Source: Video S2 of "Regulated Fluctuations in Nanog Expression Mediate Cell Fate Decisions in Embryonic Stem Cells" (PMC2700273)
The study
The authors use fluorescent reporters, cell sorting, live imaging and mathematical modelling to study how expression of the pluripotency factor Nanog varies among cultured mouse embryonic stem (ES) cells and over time.

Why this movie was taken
It follows individual living cells of the TNGA line, which carries GFP inserted into the Nanog locus (green, brighter when there is more reporter; GFP is itself fairly stable, so it may lag behind Nanog). Cells were sorted by flow cytometry from the region between the low-GFP and high-GFP peaks (the frame label "MN" probably means medium Nanog), plated on gelatin in culture medium and left for about 24 h before filming. Single panel: the green channel overlaid on what looks like a transmitted-light image, 20x objective, one frame every 30 min. Filming lasted 50 h or more; this file shows the first 39 h. The clock counts from the start of filming, not from sorting. Scale bar 10 µm. No drug or differentiation treatment is mentioned.

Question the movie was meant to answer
What happens to GFP level in individual cells and their daughters over time, when they start from the intermediate region?

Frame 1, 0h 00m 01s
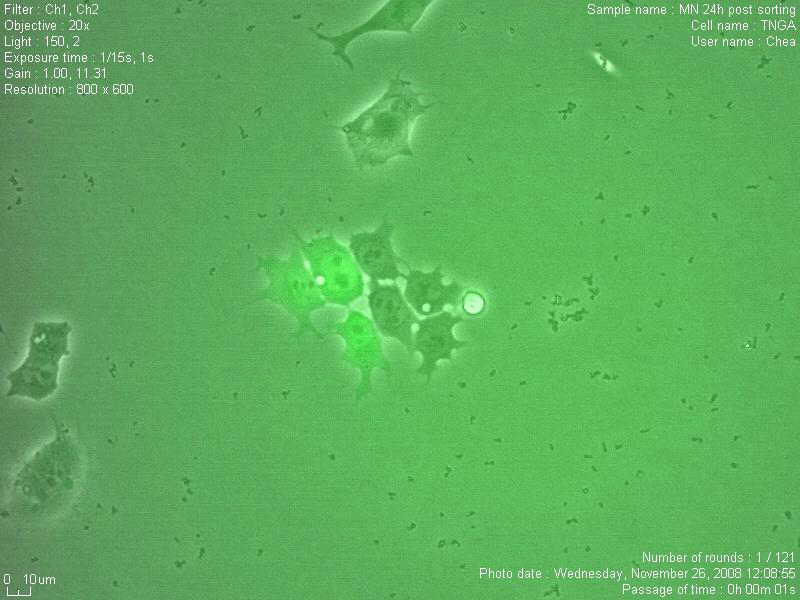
These mouse ES cells maintain pluripotency through a transcription factor network that includes Oct4, Sox2 and Nanog. Oct4 is fairly uniform in such cultures, whereas Nanog varies widely, and low-Nanog cells can remain undifferentiated although they are more prone to differentiate. In TNGA cells, GFP reports activity of the Nanog locus: it rises when the locus is active, but after shutdown it fades slowly, through decay and dilution at division. The experiment asks whether cells sorted from the intermediate region hold that level, drift to one side or split between both, and whether sisters stay alike.

About a day after sorting, the population is already mixed. In the central colony of about seven touching cells, two carry strong GFP, a neighbour at the edge carries less, and the other four show little or none, as do most of the scattered cells. Neighbours sharing medium and contacts therefore differ, which argues against the shared environment alone setting the level. The cells had probably diverged before filming, though imperfect sorting could contribute, and the colony may come from several founders. Most cells are flat, spread and attached by short protrusions, with visible nucleoli; the small refractile sphere at the colony edge is probably a dying cell.

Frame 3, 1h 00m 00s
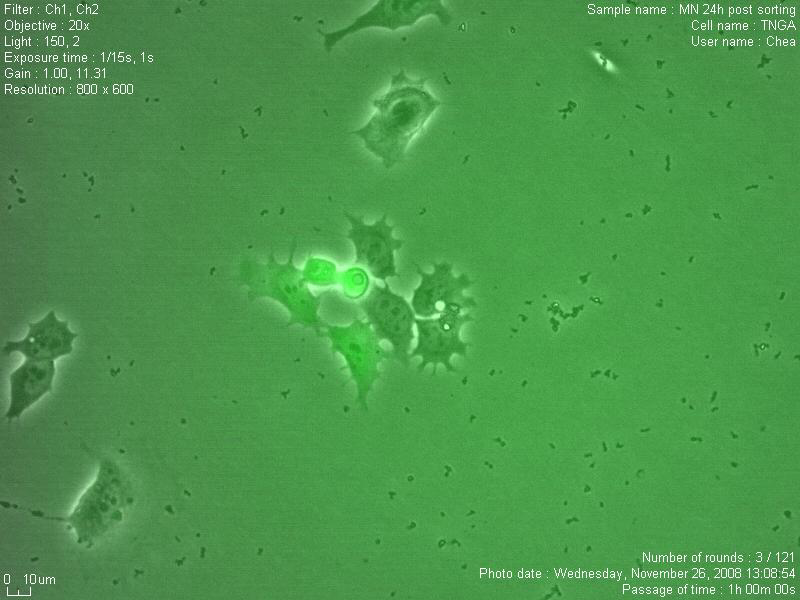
The brightest GFP cell in the colony has gone through mitosis, giving the first pair of sisters whose Nanog reporter can be compared. It first drew in its edges, rounded up and lost its visible nucleoli, as expected when adhesions loosen and chromosomes condense; by 1 h two compact, touching daughters lie in its place. Both are strongly fluorescent, as expected if cytoplasmic GFP is shared out at cytokinesis: each daughter gets about half the molecules in about half the volume, so concentration is preserved. Their extra brightness probably reflects their rounded, thicker shape rather than a burst of Nanog transcription. Likeness now therefore shows inheritance of the protein, not yet of the locus's activity.

The other colony cells keep their reporter ranking, with the low cells still dark, so no switching is evident. The refractile sphere has given way to irregular fragments, which supports the earlier reading of a dying cell.

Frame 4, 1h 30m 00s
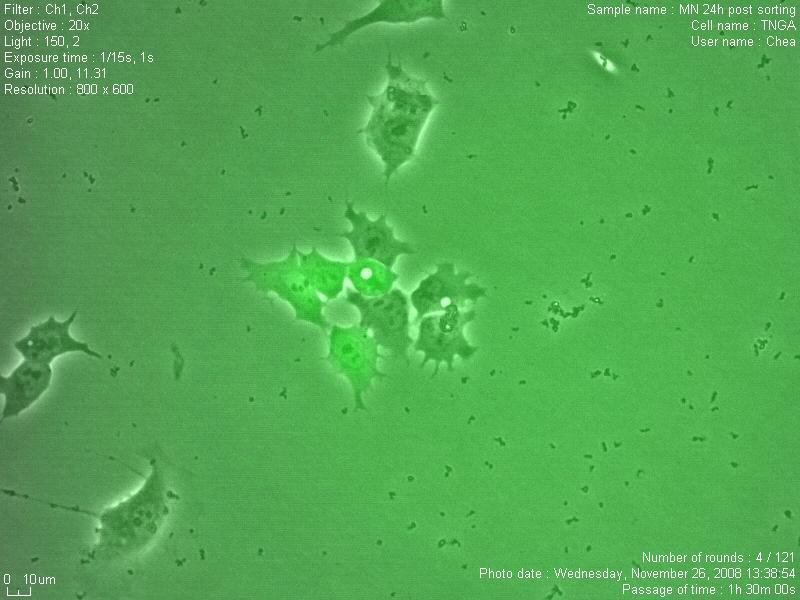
The two new sisters are leaving mitosis and re-attaching: the one beside the weaker GFP cell has flattened against it and put out small spikes, while its sister is still compact but no longer a sphere. Adhesions and actin-based protrusions are probably being rebuilt as the cells enter G1. As they spread, their GFP signal falls, too fast for loss of a stable protein and consistent with thinner cells, which supports the reading that the mitotic brightness came from shape. Both remain clearly positive, so they still share their mother's reporter state. The refractile spot on the compact sister is unexplained.

The other strong GFP cell has drawn in and looks brighter around its nucleus. Its nucleoli remain visible, so it has not clearly entered mitosis, and thickening could explain the gain.

The isolated low-GFP cell has crawled roughly a cell width toward the colony, its trailing fibre lengthening behind it. Low cells stay dark, so no reporter switching is evident.

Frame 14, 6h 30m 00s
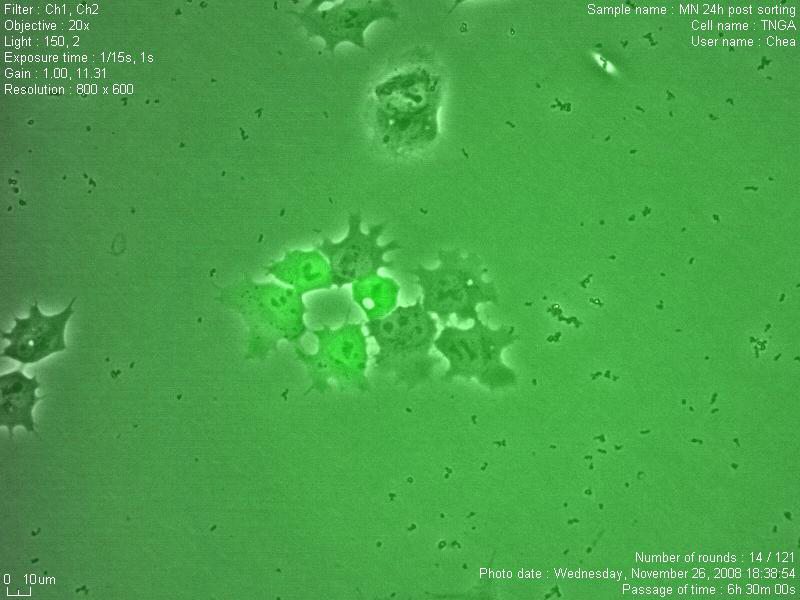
The colony spends these five hours in interphase: its four GFP-positive and four low-GFP cells all persist, with no new division, and none visibly switches class. The sisters are still both strongly positive, but one stays compact and brightest while the other has become a discrete, rounded cell beside the weaker GFP cell. Since they differ in thickness, that gap is not yet evidence of diverging Nanog activity. The other strong cell keeps visible nucleoli and spreads instead of dividing, so its earlier drawing-in was not entry into mitosis. With GFP this stable, five hours of steady signal could also hide a locus that has shut off; the low cells' continued darkness is more telling, as it argues against sustained strong reactivation.

The low cells at the colony's far side flatten into broad, thin edges, probably by actin-driven spreading. The isolated low cell did not join the colony, as its earlier path suggested: it turned away and crawled out of the field.

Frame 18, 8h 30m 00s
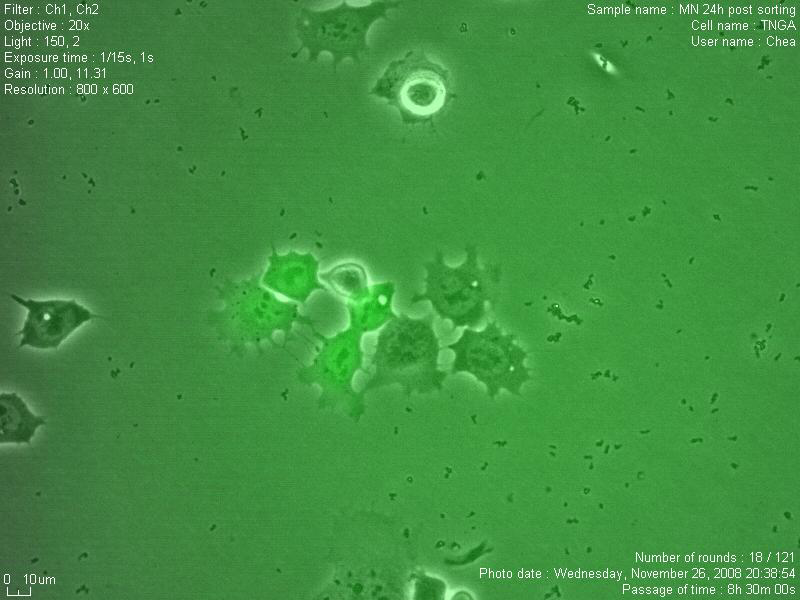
Two low-GFP cells abruptly let go of the substrate in the last half hour, probably to divide. The one bridging two GFP-positive cells was spread, spiky and nucleolated until 8 h; by 8 h 30 min it has pulled in to a small, refractile teardrop still tethered to its neighbours. Mitotic rounding fits this speed, but so would detachment before death; two daughters would decide it. The dense cell above the colony proves to be probably two overlapping cells, one of which is now a bright-rimmed sphere beside or above its flatter partner. In the colony's central low cell, the nucleoli give way to a speckled nucleus, a possible early sign of chromosome condensation.

The four GFP-positive cells stay positive and the low cells stay dark. The compact sister is becoming angular and now touches the strong cell below, so it is probably spreading at last. Its slight dimming, like the weaker cell's, cannot be read as Nanog shutdown, because the whole field darkens too.

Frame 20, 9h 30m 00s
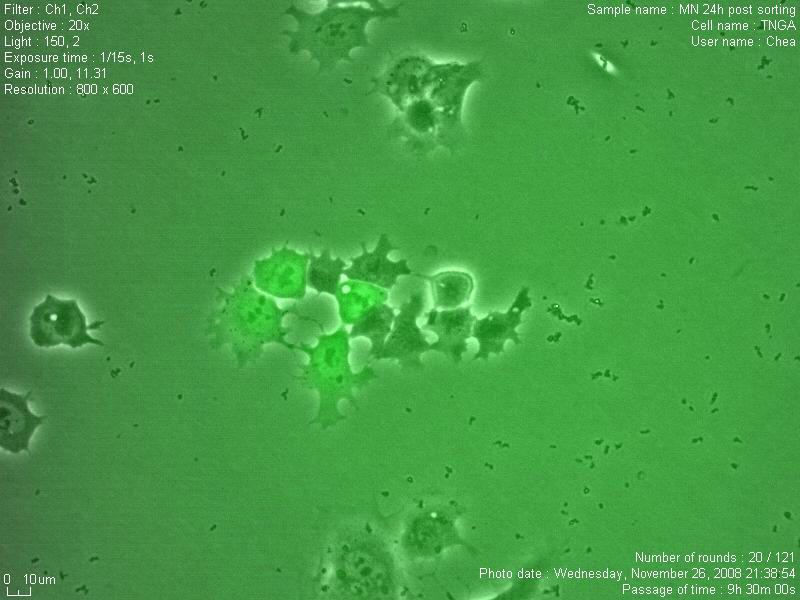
Three of the colony's four low-GFP cells divide within this hour and the fourth rounds up, so low Nanog reporter does not mean these cells have left the cycle. The tethered teardrop becomes two flat, spiky cells by 9 h, which settles it as mitosis, not death. The central cell, whose speckled nucleus did herald division, is a refractile sphere at 9 h and two spread daughters by 9 h 30 min; its outer neighbour splits likewise. Such close timing suggests, without proving, that these cells share a recent ancestor, so their common low state could be inherited.

All six daughters are dark, so division did not visibly reactivate the locus, though new GFP would need time to accumulate. Low cells go from four to seven while GFP-positive cells stay at four: proliferation alone shifts the mix, without switching. The positive cells' slight brightening accompanies a brighter field.

Above the colony, the sphere has collapsed into a crowded, flattened cluster, probably after dividing, but overlap hides the daughters.

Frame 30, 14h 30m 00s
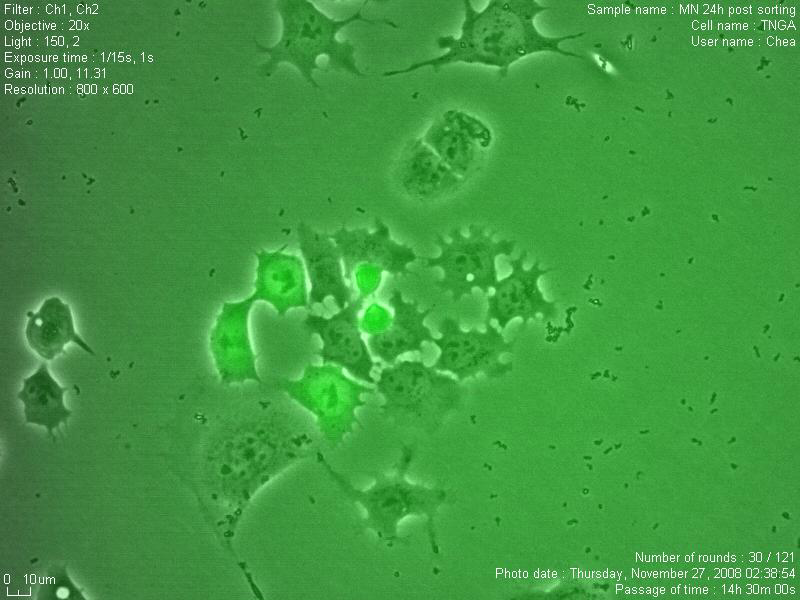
The compact GFP-positive sister, itself born by 1 h, divides again, a cell cycle of about 13 h and typical of mouse ES cells. It is still an angular, nucleated cell at 13 h 30 min; an hour later two small, bright spheres replace it, almost certainly daughters still rounded. Its sister has not divided but stays strongly positive, so both have kept the state through a cycle. Halving at division without new synthesis would have dimmed them as they regrew, so the locus probably stayed active.

The fourth low cell has also divided, making eight. They re-spread and stay dark for about five hours, so none visibly reactivates the reporter. The weaker positive cell narrows and brightens, which thickening could explain.

The cluster above the colony resolves into three cells, supporting the suspected division: one crawls away, while two seal into a smooth-edged pair, probably through E-cadherin. A large, flat, granular low cell arrives below; differentiation is possible, but shape alone cannot show it.

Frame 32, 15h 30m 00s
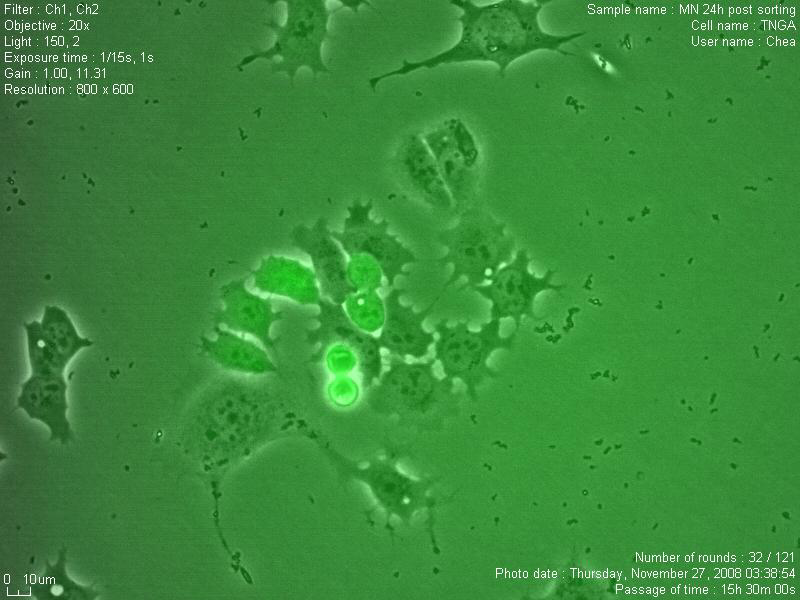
The GFP-positive cells are now dividing in close succession, and each passes its reporter level to both daughters. The weaker cell's earlier narrowing and brightening was probably preparation for mitosis: by 15 h it is two cells, and by 15 h 30 min both are flat, nucleated and similarly modest in GFP. The strong cell below still shows a nucleus at 15 h; half an hour later it is two touching spheres, probably in telophase, with a bar in one that may be condensed chromosomes. Their glare is again best explained by rounding.

The compact sister's daughters confirm this: they dim as they flatten and regain nuclei, yet stay clearly positive. Her undivided sister has lost its distinct nuclear outline and may be next.

Positive cells go from five to seven, against eight persistently dark low cells in the colony. The earlier tilt toward low cells therefore largely reflected division timing, not a lasting proliferative advantage, and still no cell visibly switches class.

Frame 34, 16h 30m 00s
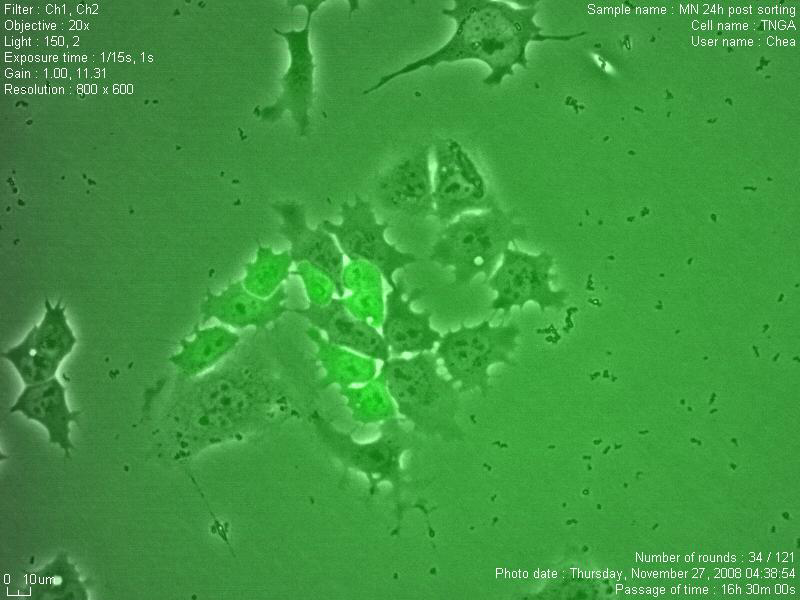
The last undivided GFP-positive cell, sister of the one that divided at about 14 h, completes the round. As its lost nuclear outline suggested, it is two joined spheres at 16 h, and by 16 h 30 min its daughters have flattened and regained nuclei. The original sisters thus took roughly 13 h and 15 h to cycle, yet all four of their daughters remain clearly positive and at similar levels, so the small timing difference brought no visible split in reporter state.

The newest daughters have moved apart, one against a weaker GFP cell and the other beside its bright cousins, offering a test of inheritance against neighbourhood. The strong cell's daughters also spread rapidly and stay alike in GFP.

The colony has gone from four positive and four low cells to eight of each: both classes doubled once, with no visible switching. Because GFP is stable and these daughters are young, recent shutdown could still be hidden.

Above the colony, a faint cell that passed for low rounds into a doublet at 16 h and re-spreads, having probably divided. While round it shows clear GFP, whereas low cells have shown almost none even as mitotic spheres. It therefore carries a weak reporter, so not every dim cell in the field is fully off.

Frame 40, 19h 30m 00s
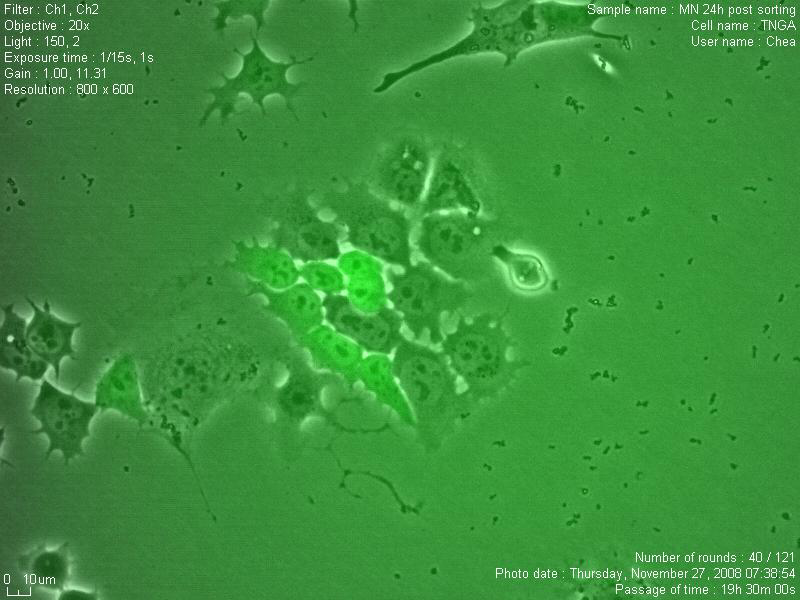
Two reporter levels begin to separate among close relatives: the compact sister's two daughters accumulate GFP while the other six positive cells do not. Between 16 h 30 min and 19 h 30 min this pair's signal over the medium climbs by about a third, and the cells do not shrink, so thickening alone is unlikely. Their cousins, born from her sister within about two hours, hold or slip slightly. The Nanog locus is therefore probably more active in one branch of a family that started this cycle level; the two sisters in that branch rise together.

Meanwhile one GFP-positive cell leaves the colony. Apparently a daughter of the weaker GFP cell, it loses contact with its sister between 17 h 30 min and 18 h, crawls around the large granular cell and reaches low cells outside. It stays modestly positive, as does the sister drawn into the colony, so changing neighbours has not visibly changed its reporter, although 90 minutes is too short to reveal shutdown.

The newest sisters come together again, so they no longer offer a clean test of inheritance against neighbourhood. No low cell lights up.

Low cells above and beside the colony spread into its gaps and join it, probably through cadherin contacts. A low cell at its outer edge, still flat at 19 h, is now a refractile teardrop; mitotic rounding is likely, but detachment or death remains possible.

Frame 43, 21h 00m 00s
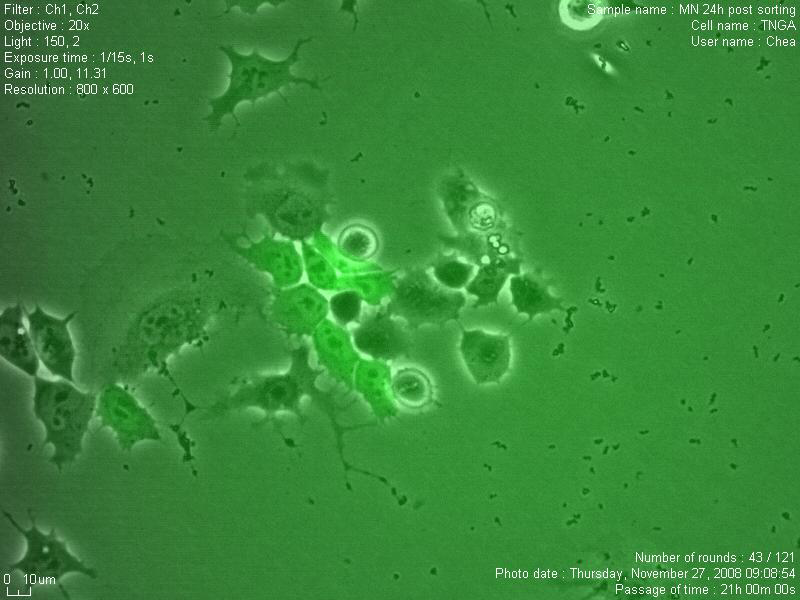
The low-GFP cells enter a second, closely timed round of division, about 12 h after their 9 h burst. The cell enclosed by GFP-positive neighbours draws in by 20 h 30 min and is replaced by two dark, compact cells at 21 h, probably daughters. Two other low cells round into refractile spheres, one with a central dark bar that may be condensed chromosomes, while the outermost contracts into a polygon, perhaps following them. This recurring timing strengthens, without proving, the idea of shared ancestry.

The teardrop had already become two spread low cells by 20 h, so it was mitotic. Its new neighbour differs: one of the smooth-edged pair turns granular and refractile, then sheds blebs, so it is probably dying.

All eight positive cells stay positive, and the brightest pair dims as it stretches beside its rounding neighbour, more likely thinning than shutdown. New low daughters remain dark; division has again not visibly reactivated Nanog.

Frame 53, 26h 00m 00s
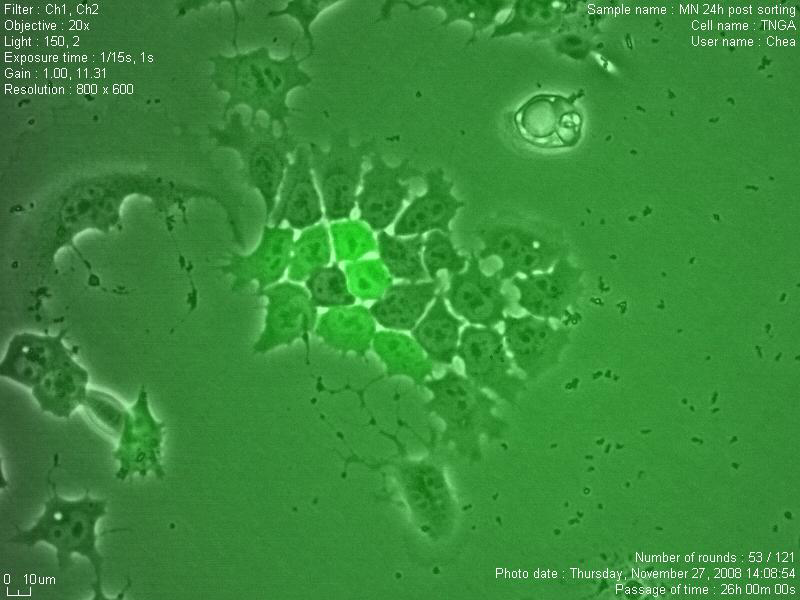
The low-GFP cells complete their second round while the positive cells stay in interphase and drift further apart in reporter level. The spheres and polygon seen at 21 h were indeed mitotic: by 22 h 30 min spread dark cells have replaced them, and another low cell above the colony has become two small spheres. A further low cell stays rounded from about 22 h to 24 h 30 min before two dark cells occupy its place, perhaps a slow mitosis. About sixteen low cells now adjoin seven positive ones, with the eighth positive cell outside; recruitment contributed too.

The brightest pair returns to its earlier level as it recovers from stretching, which fits thinning, not shutdown, at 21 h. It now covers more area at that level, so its total GFP has also grown. The six other positive cells fade slightly and by 26 h average only half the pair's signal, although none has divided and all share the same light. Their synthesis has probably dropped to little more than replaces losses.

The low cell ringed by positive neighbours remains dark for five hours, so contact is not enough to switch on its reporter.

Spread cells knit into a sheet, probably through cadherin junctions. The blebbing cell swells, vacuolates and detaches, confirming probable death. Below the colony, a low cell rounds and re-spreads without visible daughters: rounding alone does not prove mitosis.

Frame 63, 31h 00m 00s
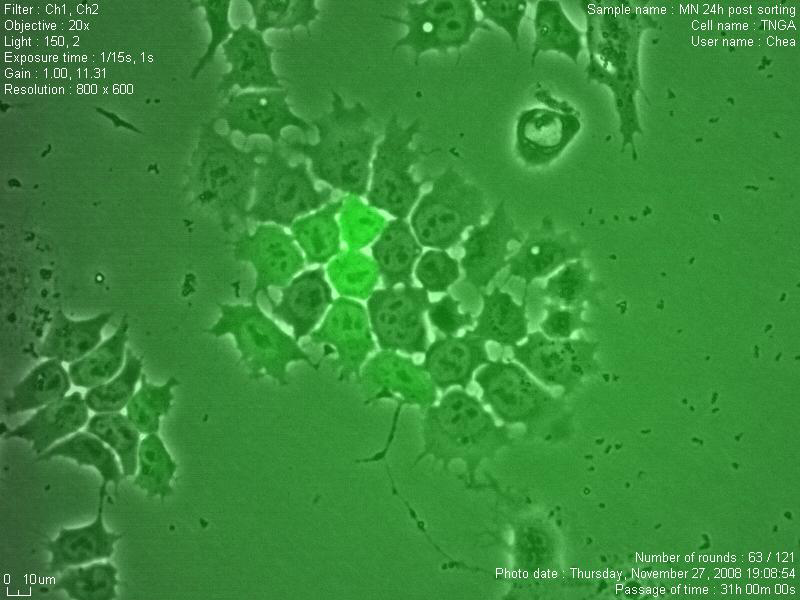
The GFP-positive cell that left the colony at about 18 h has divided outside it, strong evidence that reporter state follows the lineage rather than the neighbours. After more than ten hours among low cells, it becomes two bright spheres at 29 h 30 min, about 14 h after its birth. By 31 h both daughters are spread and equally positive, above the low cells they touch. They are now modest, but so is their aunt, which stayed in the colony: she has faded in step with them to almost the same level, so place made little difference. The enclosed low cell is still dark some ten hours after birth.

All six positive cells outside the brightest pair's branch, or their daughters, have dimmed since 26 h. Those in the colony have not divided or clearly spread, so loss of GFP is more likely than thinning. The pair holds its level under the same light and is now about two and a half times as bright. Slow decay or bleaching of old GFP, no longer matched by synthesis, would explain the fading; it makes reduced Nanog-locus activity likely without proving it.

The colony's seven positive cells have not divided 15 to 17 h after birth. Several outer low cells do, and two pairs of small dark cells at the colony's far edge at 31 h probably mark the start of a third low round. My earlier view that low cells had no lasting proliferative advantage may therefore be wrong. Above the colony, the faintly positive cell also divides, at 28 h 30 min.

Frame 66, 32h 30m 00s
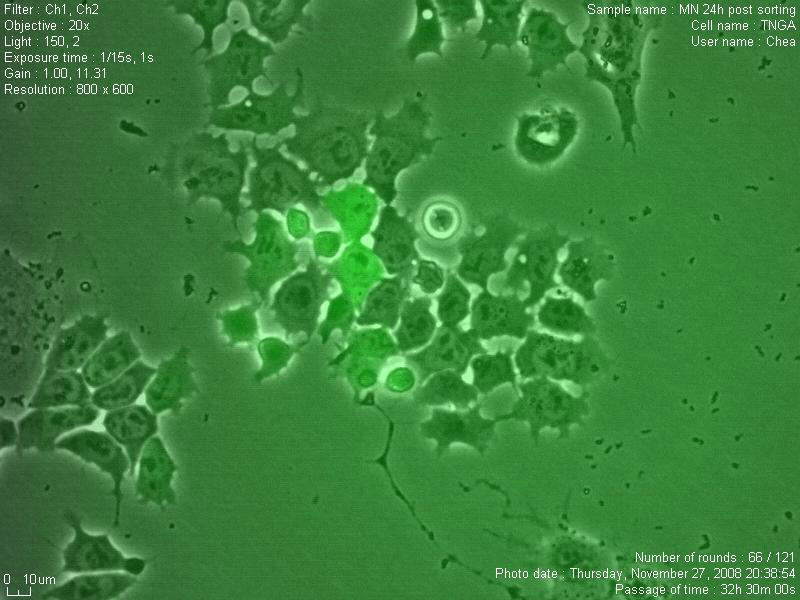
Four of the colony's seven GFP-positive cells divide within 90 minutes, so their long interphase was delay, not exit from the cycle. One lower cell draws in at 31 h 30 min and is two bright, compact daughters by 32 h. Its neighbour and the outlying positive cell are then rounded, and both have divided by 32 h 30 min, as has the weaker cell beside the bright pair. Positive cells in the colony rise from seven to eleven.

All eight daughters remain positive, but several are only modestly fluorescent though still compact. This suggests lower GFP content than in the undivided bright pair, so thinning alone may not explain the earlier dimming; one daughter looks dimmer than its sister, but shape and overlap make that uncertain.

Low cells do enter a third round: one shows a probable metaphase plate at 31 h 30 min, others follow, and another is a mitotic-looking sphere at 32 h 30 min. Their daughters stay dark, keeping the low lineages about a round ahead. A small, crumpled low cell may be dividing or dying.

